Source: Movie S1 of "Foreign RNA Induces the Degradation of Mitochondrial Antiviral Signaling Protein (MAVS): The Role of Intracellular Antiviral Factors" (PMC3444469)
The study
The authors introduce foreign RNA into cultured human cells, mainly the A549 lung cancer line, and study how the antiviral adaptor protein MAVS and its mRNA are regulated. PolyI:C is a synthetic double-stranded RNA that mimics viral RNA; it is delivered by lipid transfection (Lipofectamine 2000).

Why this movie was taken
To watch living A549 cells after polyI:C transfection (250 ng/well). The frames are greyscale transmitted-light images; no fluorescent marker is described. Single panel, 20x long-working-distance objective, inverted microscope, 37°C, 5% CO2. The methods state one image every 15 min for 16 h; the printed clock (h:min:s) reads 0:00:11 in the first frame and 16:30:16 in the last. No scale bar is given. Untransfected control cells were also filmed; the caption mentions only transfected cells, but the file has about 125 distinct frames, more than one 15-min series would give, so it is unsure whether a control sequence is included or the clock restarts.

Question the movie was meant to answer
Does the appearance or behaviour of the cells change over the hours after polyI:C transfection, and if so how and when?

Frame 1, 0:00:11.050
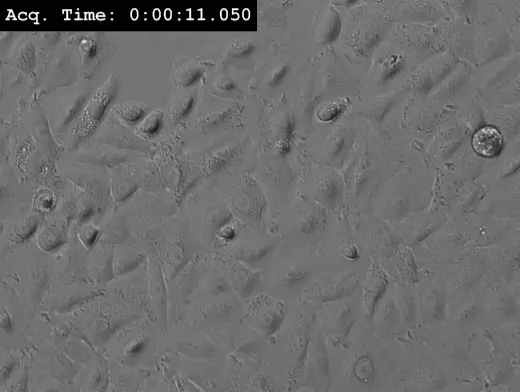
A549 cells are a human lung adenocarcinoma line with features of alveolar type II epithelium, and here they form an adherent sheet, seen only through differences in thickness and refractive index. Lipofectamine carries polyI:C into such cells by endocytosis, and some escapes into the cytosol. In other work, the helicases RIG-I and MDA5 bind this double-stranded RNA and drive MAVS on mitochondria to assemble into a signalling platform, which activates IRF3 and NF-κB and so interferon production. MAVS can also promote apoptosis, while PKR and RNase L, further dsRNA-driven responses, shut down translation and degrade RNA. The movie can therefore test whether sensing RNA ends in visible damage or death, but not the signalling itself.

At the start most cells are healthy: they are flat, well spread and in contact with neighbours, some nuclei are discernible, and only a small cell-free gap remains near the top. The population is not uniform. One elongated cell is packed with vesicles around its nucleus, possibly lipid droplets, lamellar bodies or vacuoles. A few cells are compact or rounded, and one is a granular sphere, either dying or in mitosis. These few set the baseline against which later rounding must be judged. Granules along many cell borders could be lipid–RNA complexes, cell-surface projections or debris.

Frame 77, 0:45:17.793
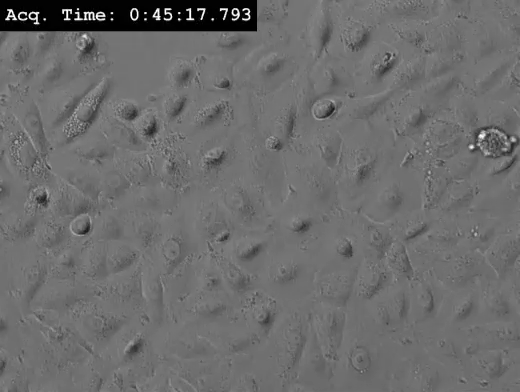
The one granular sphere is now blebbing, while the sheet as a whole shows no general damage. The sphere kept its outline for the first 15 min, turned lumpy by 30 min and now carries bright blebs, but its body stays whole. That favours dying over the mitosis left open earlier: in apoptosis, caspase-cleaved ROCK1 drives actomyosin contraction that pushes out such blebs (PMC8087448). Yet rounded, poorly attached living cells can also bleb and retract the blebs (PMC6414319), so only lasting blebs or fragmentation would settle it. Because the cell was already round when filming began, its state says little about MAVS signalling.

A second cell, at left, drew in from a teardrop to a smooth, bright-rimmed ball within about 30 min. It may be rounding for mitosis or detaching early; division or blebbing would decide.

Most neighbours remain spread, the vesicle-packed cell is intact, and cells beside the gap shift only slightly. RNA sensing could already be under way, but it has no visible population-wide effect yet.

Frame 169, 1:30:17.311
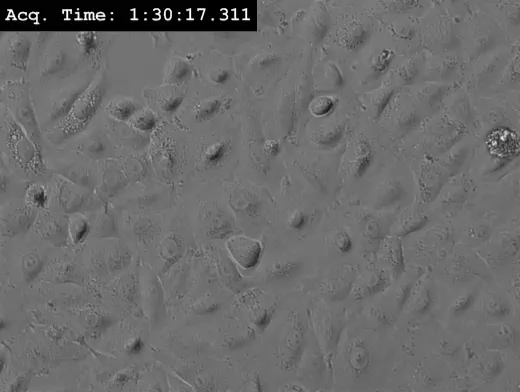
The sheet still holds together, and single cells are changing shape in different directions, so no shared response to polyI:C is visible. In the centre, one cell pulled into a thick, sharp-edged wedge between about 1:15 and 1:30. Contraction that fast fits actomyosin tension with loss of adhesion, either as mitotic rounding begins or as early detachment; its smooth surface, without blebs, does not yet favour death.

The left-hand ball neither divided nor blebbed. It lost its round outline and became an angular teardrop, probably re-attaching, which weakens both earlier readings, mitosis and early detachment. The granular sphere has drawn its protruding blebs back to a knobbly surface and has not shed fragments. That fits blebs that were reversible as well as a stalled death, so its fate is now less certain.

Beside the gap, a cell has pushed out a thin, curved lamella, and the vesicle-packed cell looks flatter, with its vesicles more dispersed. Such spreading probably needs working actin and adhesions, so these cells remain active whatever RNA sensing is under way.

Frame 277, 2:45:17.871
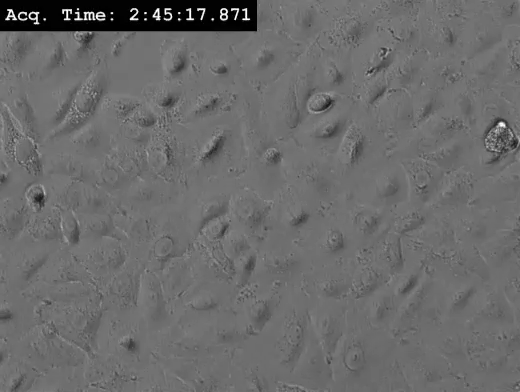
The sheet is still proliferating: the central wedge-shaped cell has divided, which settles its contraction as mitotic rounding rather than early detachment. It was more rounded by 1:45, was a pair of smooth daughters by 2:00, and both daughters were flattening by 2:15, blending back into the sheet by 2:45. The split itself fell within one 15-min interval, as expected when anaphase and an actomyosin ring quickly cleave a cell; re-spreading took longer, probably because adhesions had to be rebuilt. A cell already committed to mitosis might finish despite early RNA sensing, and whether this one took up polyI:C is unknown, so the division argues only against a rapid general collapse.

The left-hand teardrop keeps flattening, which supports re-attachment, and two adjoining compact cells below the gap also spread. The granular sphere has kept one bright protrusion since about 2:00 but stays whole, so its early blebbing has not gone on to fragmentation. No new wave of rounding or blebbing is visible.

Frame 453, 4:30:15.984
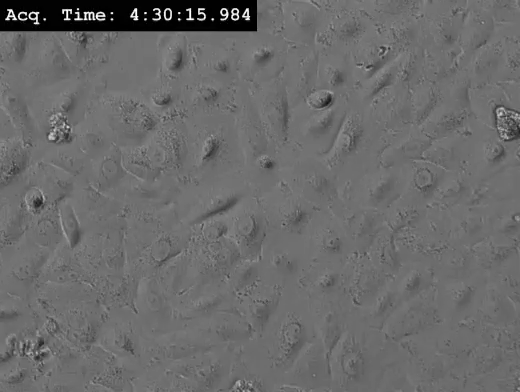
Cell death is now starting in cells that were spread when filming began. The vesicle-packed cell was still attached at 3:15, a granular, blebbing ball by 3:30, and a shrunken, many-lobed cluster by 4:30. Shrinkage and blebbing without swelling favour apoptosis, probably caspase-driven contraction after adhesions were cut. A second cluster of fragments appeared at lower left by 4:00, and a third lumpy cell, partly cut off, lay at the bottom edge by 4:15.

A lag of hours fits dsRNA sensing followed by death. In other work on A549 cells, loss of RNase L, but not of MAVS or PKR, protected them from transfected polyI:C (PMC5404912), so RNase L is a likelier executioner than MAVS alone. Lipid toxicity or chance could also explain so few deaths, since lipofection itself can trigger caspase-dependent death (PMC10711006).

Another vesicle-rich cell, at the left edge, rounded by 3:00, appeared as two bodies by 3:15 and was re-spreading by 3:45, probably a division. Vesicles alone therefore do not mark a cell for death. The granular sphere at the right stretched into a wedge by 4:00, still whole. Most of the sheet remains spread, so the response, if it is one, is cell by cell.

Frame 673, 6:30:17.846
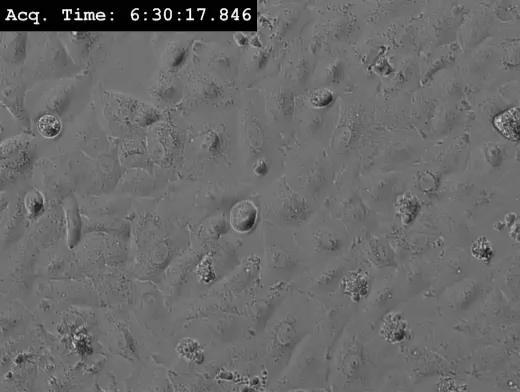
Cell death has now become a scattered wave, consistent with a delayed, probably apoptotic response. About nine more spread cells collapsed into blebbing, lumpy clusters, with the first by 5:15 and about half after 5:30. The central one was flat but granular at 5:15 and a blebbing heap by 5:30, a switch fast enough to fit abrupt caspase activation, adhesion loss and ROCK1-driven contraction. Deaths arise among intact neighbours rather than spreading from one site, so cells probably cross a threshold individually, perhaps because polyI:C dose or signalling strength differs. This acceleration weakens chance as an explanation, but lipid toxicity remains possible, and the images cannot separate MAVS, PKR and RNase L.

The formerly vesicle-packed cell lost its lobes by 5:30 and became a rim-bounded sphere. It did not swell and kept its dense vesicles, so it probably drew its blebs back or resealed; nothing yet shows that its membrane has failed.

Not all rounding is death: after 5:45 another central cell drew in and its nuclear outline faded, and it is now a smooth ball without blebs, probably entering mitosis.

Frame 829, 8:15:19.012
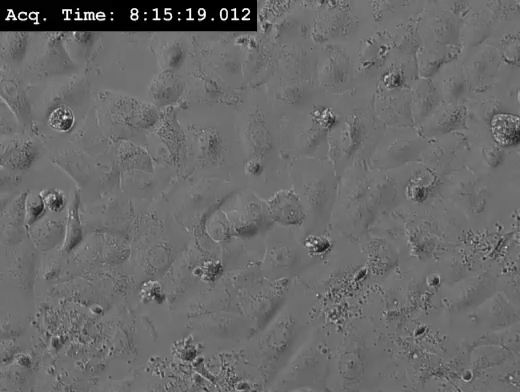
The dying cells are now going beyond blebbing and breaking apart, while new cells keep entering death. Right of centre, one blebbing heap loosened by 6:45 and had scattered into dozens of small bodies by 7:00; several others, at the right and lower left, had dispersed by 7:30. This looks like release of apoptotic bodies, and the dense remnants left behind are probably condensed nuclear material. Dispersal is not universal: the rim-bounded sphere persists and some heaps stay compact.

New collapses continue among spread neighbours: one below the centre was flat at 7:00, a lumpy, granular heap by 7:15, and shrunken by 7:45, and another at left was blebbing by 8:00. A thick, bright-rimmed oval cell above the centre, stable since filming began, became a lumpy heap by 7:30, so early rounding had not meant early death. A cell beside the central daughters has just drawn in a scalloped edge, perhaps starting to detach.

The smooth central ball had divided by 6:45, confirming mitosis, and its daughters were flattening by 7:30. Division and death therefore coexist, and most of the sheet still survives.

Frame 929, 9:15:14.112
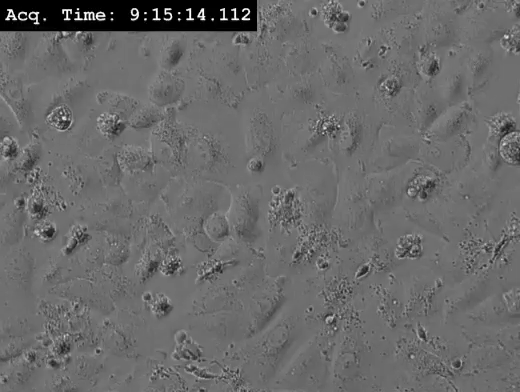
Apoptosis-like death is accelerating: about ten more attached cells collapsed in this hour, roughly as many as in the two hours before 6:30. The cell with the scalloped edge shows the programme's speed, drawing into a granular ball by 8:30, turning lumpy by 9:00 and scattering into many small bodies by 9:15. That confirms its suspected detachment and fits quick adhesion loss and contraction, probably caspase-driven, after hours of hidden signalling.

At left, the elongated cell shrank by 8:30 and was blebbing by 8:45, alongside a neighbour. Below the gap, a cell still flat at 8:45 was a blebbing ball by 9:15. Close-set deaths at left leave room for local influence, such as secreted interferon or shared exposure, but isolated deaths elsewhere still favour individual thresholds.

At the right edge, the granular cell that was a sphere when filming began lost the wedge shape it had held since about 4:00 and is a smooth-rimmed sphere again by 9:00. It has blebbed, stretched and re-rounded without fragmenting, unlike the cells collapsing around it; whether it is alive cannot be told from shape. The central daughters survive, and no new division is evident. The sheet is visibly thinning, but lipid toxicity remains unexcluded.

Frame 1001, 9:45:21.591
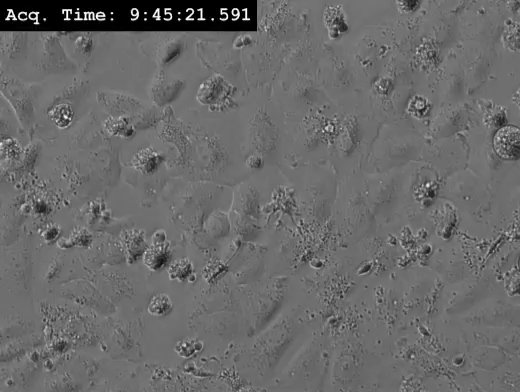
Death is quickening again: about eight more attached cells collapsed in these 30 min, against about ten in the previous hour. Left of centre, a flat, granular cell had become a ball by 9:30 and a smaller, denser heap by 9:45. Above it, another cell was still spread at 9:30 but a large blebbing mass by 9:45. Such all-or-none switches again suggest abrupt caspase activation.

Below them, two neighbours collapsed one after the other beside existing corpses, making a row of dying cells. That strengthens the case for local influence, although separate collapses at the top and right keep individual thresholds plausible.

Fragmentation also varies. On the right, a compact heap separated into several large, rounded bodies, whereas the central heap shrank and now bears branching strands, possibly membrane protrusions or retraction fibres. The granular right-edge sphere, round since before these deaths began, stays smooth and intact, so it is not part of the wave.

Near the top left, two still-smooth cells have thickened and drawn in, perhaps losing adhesion. No division is visible.

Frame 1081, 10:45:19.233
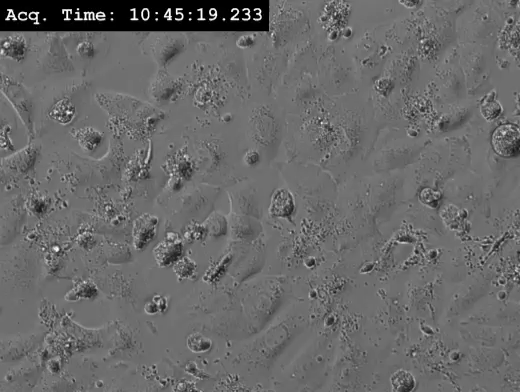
New deaths continue, but the quickening seen before 9:45 has not held: about six attached cells clearly collapsed in this hour, against about eight in the previous half hour. The most susceptible cells may already be gone, although counting is harder among the debris. The vesicle-filled cell left of centre was still spread at 10:15, a blebbing heap by 10:30 and loosening by 10:45. A cell to its left and one beside the central daughters were flat at 10:00, had drawn in by 10:15 and were dense, lumpy balls by 10:30. Collapse again takes only 15–30 min, whenever it starts, as expected if caspases switch on abruptly.

Corpses are taking two late paths. Some heaps scatter into small bodies, as near the top left and upper right. Others lose their blebs and become smooth-rimmed, including the central heap, whose strands vanished by 10:00, and one near the bottom by 10:15. The latter probably reflects secondary necrosis, since this culture has no professional phagocytes to clear corpses.

The two thickened cells near the top left remain attached, which weakens their suspected detachment. No division is visible.

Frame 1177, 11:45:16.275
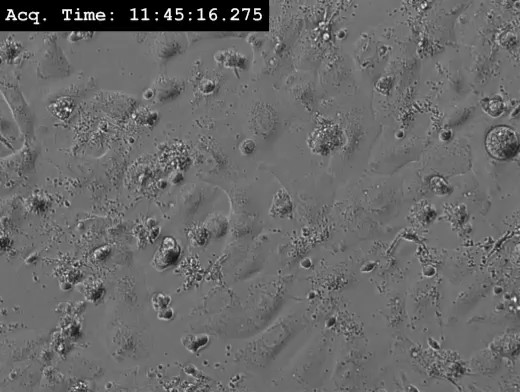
Death continues at about the slower pace: roughly four or five cells that were still attached clearly collapsed in this hour. The granular cell right of centre stayed spread until 11:15, was a blebbing heap by 11:30 and had become a tight cluster by 11:45. At lower left, the cell with the concave edge drew in more gradually from about 11:15 to a narrow, lumpy column. This again suggests that a fast execution step follows a delay that differs between cells.

Left of centre, two touching corpses separated in fate: one lost its blebs and became a compact, smooth-rimmed body by 11:30, while its neighbour scattered into small bodies by 11:45. Shared surroundings did not impose one ending, so differences in membrane integrity or cytoskeletal breakdown probably matter. The top heap sent out radiating strands by 11:00, resembling the protrusions that help dying cells fragment in other work, though retraction fibres remain possible.

Several cells below the centre remain flat, with visible nuclei; no division is evident.

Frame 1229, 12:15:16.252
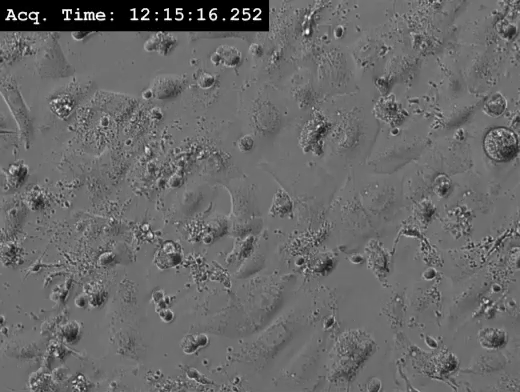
Death has quickened again: about eight attached cells collapsed in these 30 min, against four or five in the previous hour. The slowdown was therefore only a lull, which weakens the idea that the most susceptible cells were already gone; survivors probably carry a broad range of delays before crossing the death threshold. At the left edge, a spread granular cell became a blebbing heap by 12:00 and a smaller clump by 12:15. A large cell near the bottom, right of centre, was flat at 12:00 but is now thick and densely granular, probably just starting its contraction.

One of the two thickened cells near the top left is now a blebbing cluster, so its drawing-in was probably an early step towards death after all; the other remains attached.

The top heap has lost its radiating strands, and a nearby corpse has become smooth-rimmed. Some cells below the centre remain flat, and no division is visible.

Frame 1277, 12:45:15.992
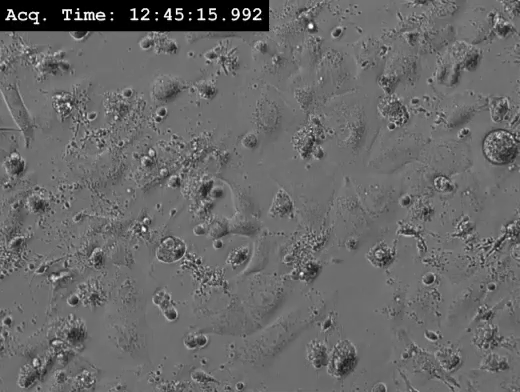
Death continues close to its recent fast pace: about six or seven attached cells collapsed in these 30 min. The large granular cell near the bottom did go on to contract: by 12:30 the site held a two-lobed blebbing mass, and by 12:45 two separate dense balls, more likely two adjoining cells dying together than a division, since both are blebbing.

Fast execution was clear near the top left, where a flat, angular cell, still spread at 12:15, was a blebbing heap by 12:30 and a ragged, elongated one by 12:45. Left of centre, a smooth cell with a visible nucleus followed by 12:30, whereas one at upper right stayed spread until then and became a lumpy mass only by 12:45. Neighbouring corpses may add local influence, but onset still differs from cell to cell.

Left of centre, an older corpse rounded up into a rim-bounded sphere by 12:30, probably secondary necrosis. The remaining thickened cell and several flat central cells persist, perhaps with weaker signalling or less polyI:C.

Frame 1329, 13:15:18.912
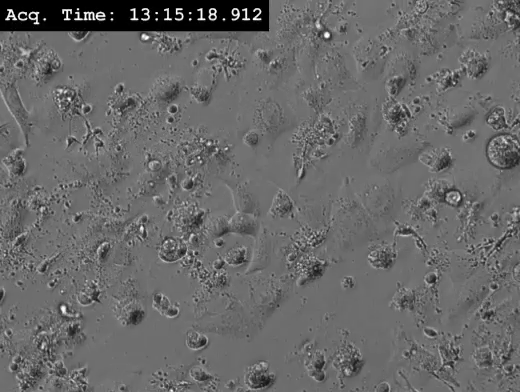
Death continues at a similar or slightly slower pace, with four or five more attached cells clearly collapsing, and it is now reaching long-lived survivors. The elongated flat cell below the centre, intact at 12:45, had pulled away from its long footprint into a blebbing heap by 13:00 and a compact ball by 13:15. Its delay of 13 h shows that staying flat meant late onset rather than protection, perhaps because of a lower polyI:C dose or more anti-apoptotic protein.

One broad cell on the right had collapsed by 13:00 while its neighbour stayed spread. At lower left, a granular cell held its shape until 13:00, then shrank around a dense mass by 13:15.

Among the corpses, one beside the remaining thickened cell near the top left swelled into a smooth dome by 13:00 that was fading by 13:15, probably from membrane failure. Another at left bears thicker branching strands, either fragmenting protrusions or retraction fibres. No division is visible.

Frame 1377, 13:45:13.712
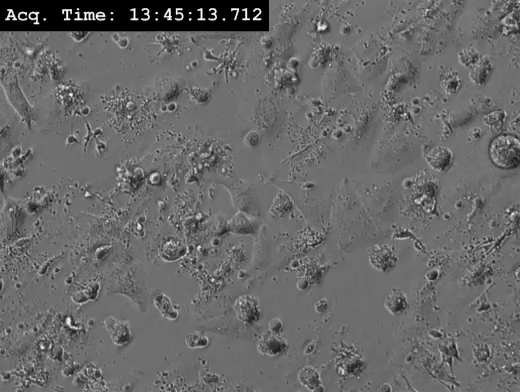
Cells that had stayed spread for more than 13 h are still entering death, with about four clear new collapses in these 30 min, close to the previous pace. Below the centre, a flat, granular cell began drawing in by 13:30 and was a blebbing ball by 13:45, leaving only a thin, faint spread area beside it. Left of centre, another collapse is first evident at 13:45, and two heaps emerged near the top. Gradual retraction in one cell and an abrupt switch in another fit variable onset before a probably caspase-driven execution step.

Older corpses keep breaking down: one beside the central survivors was compact at 13:15, ragged by 13:30 and scattered by 13:45, while a large heap above the centre dispersed to small bodies and thin strands.

Within the central group of smooth cells, the left one has narrowed to a dark wedge, perhaps losing adhesion, but its neighbours remain attached. The thickened cell near the top left lost its smooth dome by 13:30 and is now a dark core in a faint, granular footprint, without having blebbed. That could be flattening or membrane failure without the usual contraction. No division is visible.

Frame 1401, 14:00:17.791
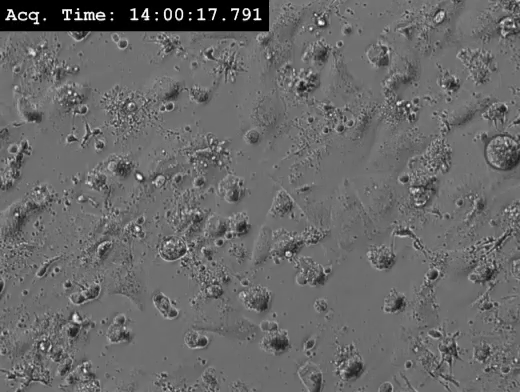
Death has reached the long-lived survivors, with about four clear collapses in 15 min, roughly double the previous pace. In the central group, the dark wedge became a lumpy, blebbing heap and the smooth cell above it a rough ball, confirming the suspected loss of adhesion; the slender cell beside them stays spread. Two neighbours dying within one interval could reflect shared exposure or local signals, or simply similar delays before a probably caspase-driven contraction. At the left edge, a long cell that was still spread at 13:45 has pulled into a dark mass at its lower end, trailing a curved edge, and another ball arose from a spread area at upper right. The altered, thickened cell near the top left is unchanged, a dark core in a faint footprint without blebs, so it has not followed the usual course.

Two compact corpses on the right scattered into small bodies, whereas one at the bottom became smooth-walled, probably through membrane failure, and the large right-edge sphere persists. The faint area below the centre is now a defined, flat, elongated shape, more likely a surviving neighbour than the footprint I suggested. No division is visible.

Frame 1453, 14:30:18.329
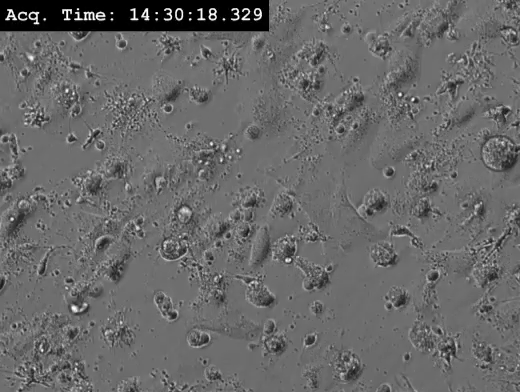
Death is working through the few cells still attached: about five clear collapses in these 30 min, no faster than the last burst, probably partly because few spread cells remain. One of the flat cells right of the central survivors was a blebbing ball by 14:15, and the long left-edge cell, already retracting at 14:00, was a blebbing heap by then. A wedge-shaped cell near the top was narrower but still spread at 14:15 and a lumpy heap by 14:30. At lower left, a second cell with a concave edge, next to the one that shrank by 13:15, kept a fading footprint until 14:15, then drew into a dark, lumpy mass. Retraction before blebbing suggests that adhesions weaken before full, probably caspase-driven, contraction.

The slender central cell remains smooth but is narrower and more sharply outlined, so it may be losing adhesion. The elongated flat cell below persists, supporting its reading as a survivor.

Older corpses still diverge: the large heap on the right had dispersed by 14:15, and a compact lower-left one scattered by 14:30. The right-edge sphere, present since the start, stays intact. No division is visible.

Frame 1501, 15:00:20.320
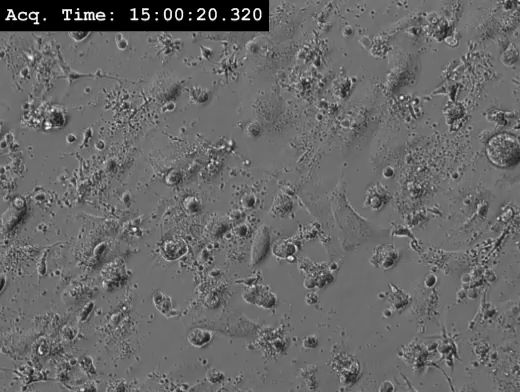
Death is slowing as attached cells run out, and the culture is now mostly breaking down existing corpses. Only one or two new collapses are clear: a dark spread area beside the large right-edge sphere became a dense, lumpy mass by 14:45. The lower-left cell that had just drawn in went on from a dark mass at 14:30 to a larger blebbing heap by 14:45, so retraction came before blebbing.

Breakdown is fast. Two neighbouring heaps at left loosened by 14:45 and were scattered small bodies by 15:00, and another beside the elongated flat cell also fragmented. In contrast, a heap beside the slender cell lost most of its blebs and became smooth-rimmed by 15:00, probably because its membrane failed before it could fragment.

The slender and elongated cells persist almost unchanged, so the slender cell's narrowing has not yet led to death. A flat cell right of them now stands out as a sharp-edged triangle, perhaps thickening as it starts to retract. The bright mass newly beside a cluster at left is more likely a loosened corpse that shifted than a new death. No division is visible.

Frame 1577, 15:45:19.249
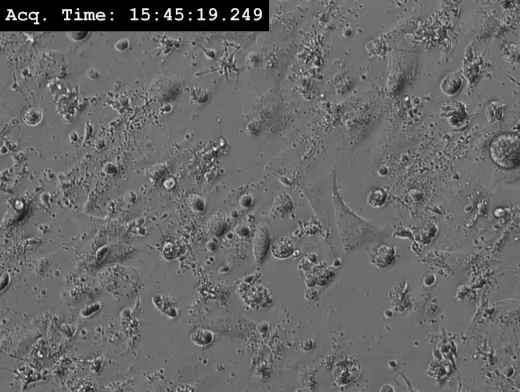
The culture is now almost entirely in the corpse-breakdown phase: I see no clear new collapse of an attached cell in these 45 min, so death has slowed further, as expected once few spread cells remain.

One corpse at lower left shows secondary necrosis in stages. It was a lumpy heap at 15:00, pushed out large rounded blebs by 15:15, swelled into a smooth granular dome by 15:30 and had faded to a thin outline by 15:45. Failing ion control and water entry probably inflated it before the membrane ruptured and its contents leaked out. A corpse at the top left followed the same course, a dome by 15:30 and fainter by 15:45. The two corpses touching at left separated: one rounded into a rim-bounded sphere by 15:30, while the bright, vesicle-laden one stayed ragged. The heap near the top right loosened.

The triangular cell has drawn in concave edges between pointed, still-attached corners, which fits rising tension on remaining adhesions and supports early retraction, but it has not blebbed. The slender cell persists, whereas the elongated flat cell looks fainter, perhaps thinning or losing contents. No division is visible.

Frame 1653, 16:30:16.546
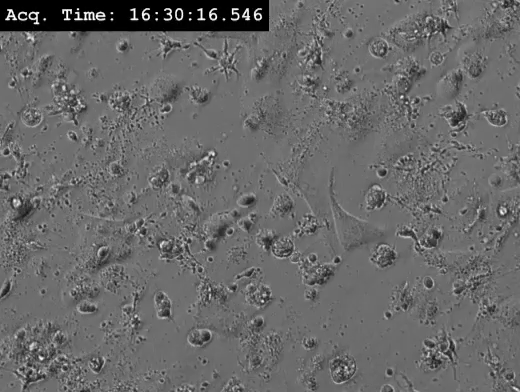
Almost no cells remain attached, and late deaths still occur among the last survivors. The slender central cell, smooth at 15:45, had collapsed by 16:00 and is now a small, lumpy ball, so its narrowing did precede death. A faint spread area at upper right became a ragged heap by 16:15, and the granular patch at lower left became a mass of blebs, probably another late collapse. The triangular cell remains attached and unblebbed, its edges still taut; a thin, faint area beside it, bounded by straight edges, may be a second spread cell. The elongated flat cell has almost faded from view.

Corpse breakdown continues: a rim-bounded sphere at upper right swelled into a fading dome by 16:00, consistent with secondary necrosis. The granular right-edge sphere, round at the start and about a fifth wider by 15:45, had shifted almost out of view by 16:00, probably by losing anchorage rather than bursting.

Overall, after the first collapse at 3:30 the sheet passed from occasional divisions to staggered, apoptosis-like death that left few survivors. That fits delayed dsRNA-driven killing, but the clock never restarted to show a control, and lipid toxicity and MAVS's own role remain untested here.

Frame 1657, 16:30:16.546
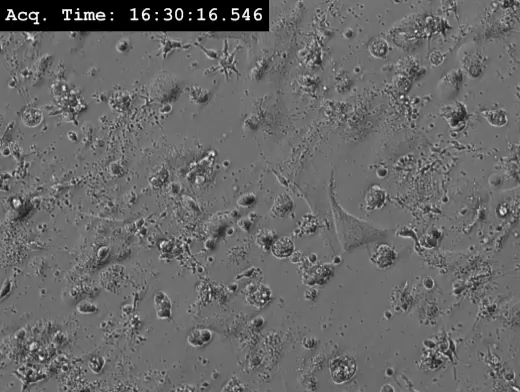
The cells did not move on in this interval: the clock is the same as in the previous frame, and the triangular survivor, the star-shaped corpse near the top, the rim-bounded spheres and the scattered bodies all keep their places and outlines. The slight differences in fine texture are no more than image compression. This is the final time point held on screen, so the stillness does not show that death or corpse breakdown has stopped.

The endpoint therefore stands: nearly the whole sheet is dead, and the triangular cell is the one clearly spread cell, still taut and unblebbed. Other cells stayed flat for hours before collapsing, so its survival at 16.5 h may be only a longer delay. The movie ends without an untransfected sequence, so the late, staggered, apoptosis-like death fits a response to polyI:C but cannot be assigned to MAVS, to another dsRNA sensor or to the lipid carrier from these images alone.

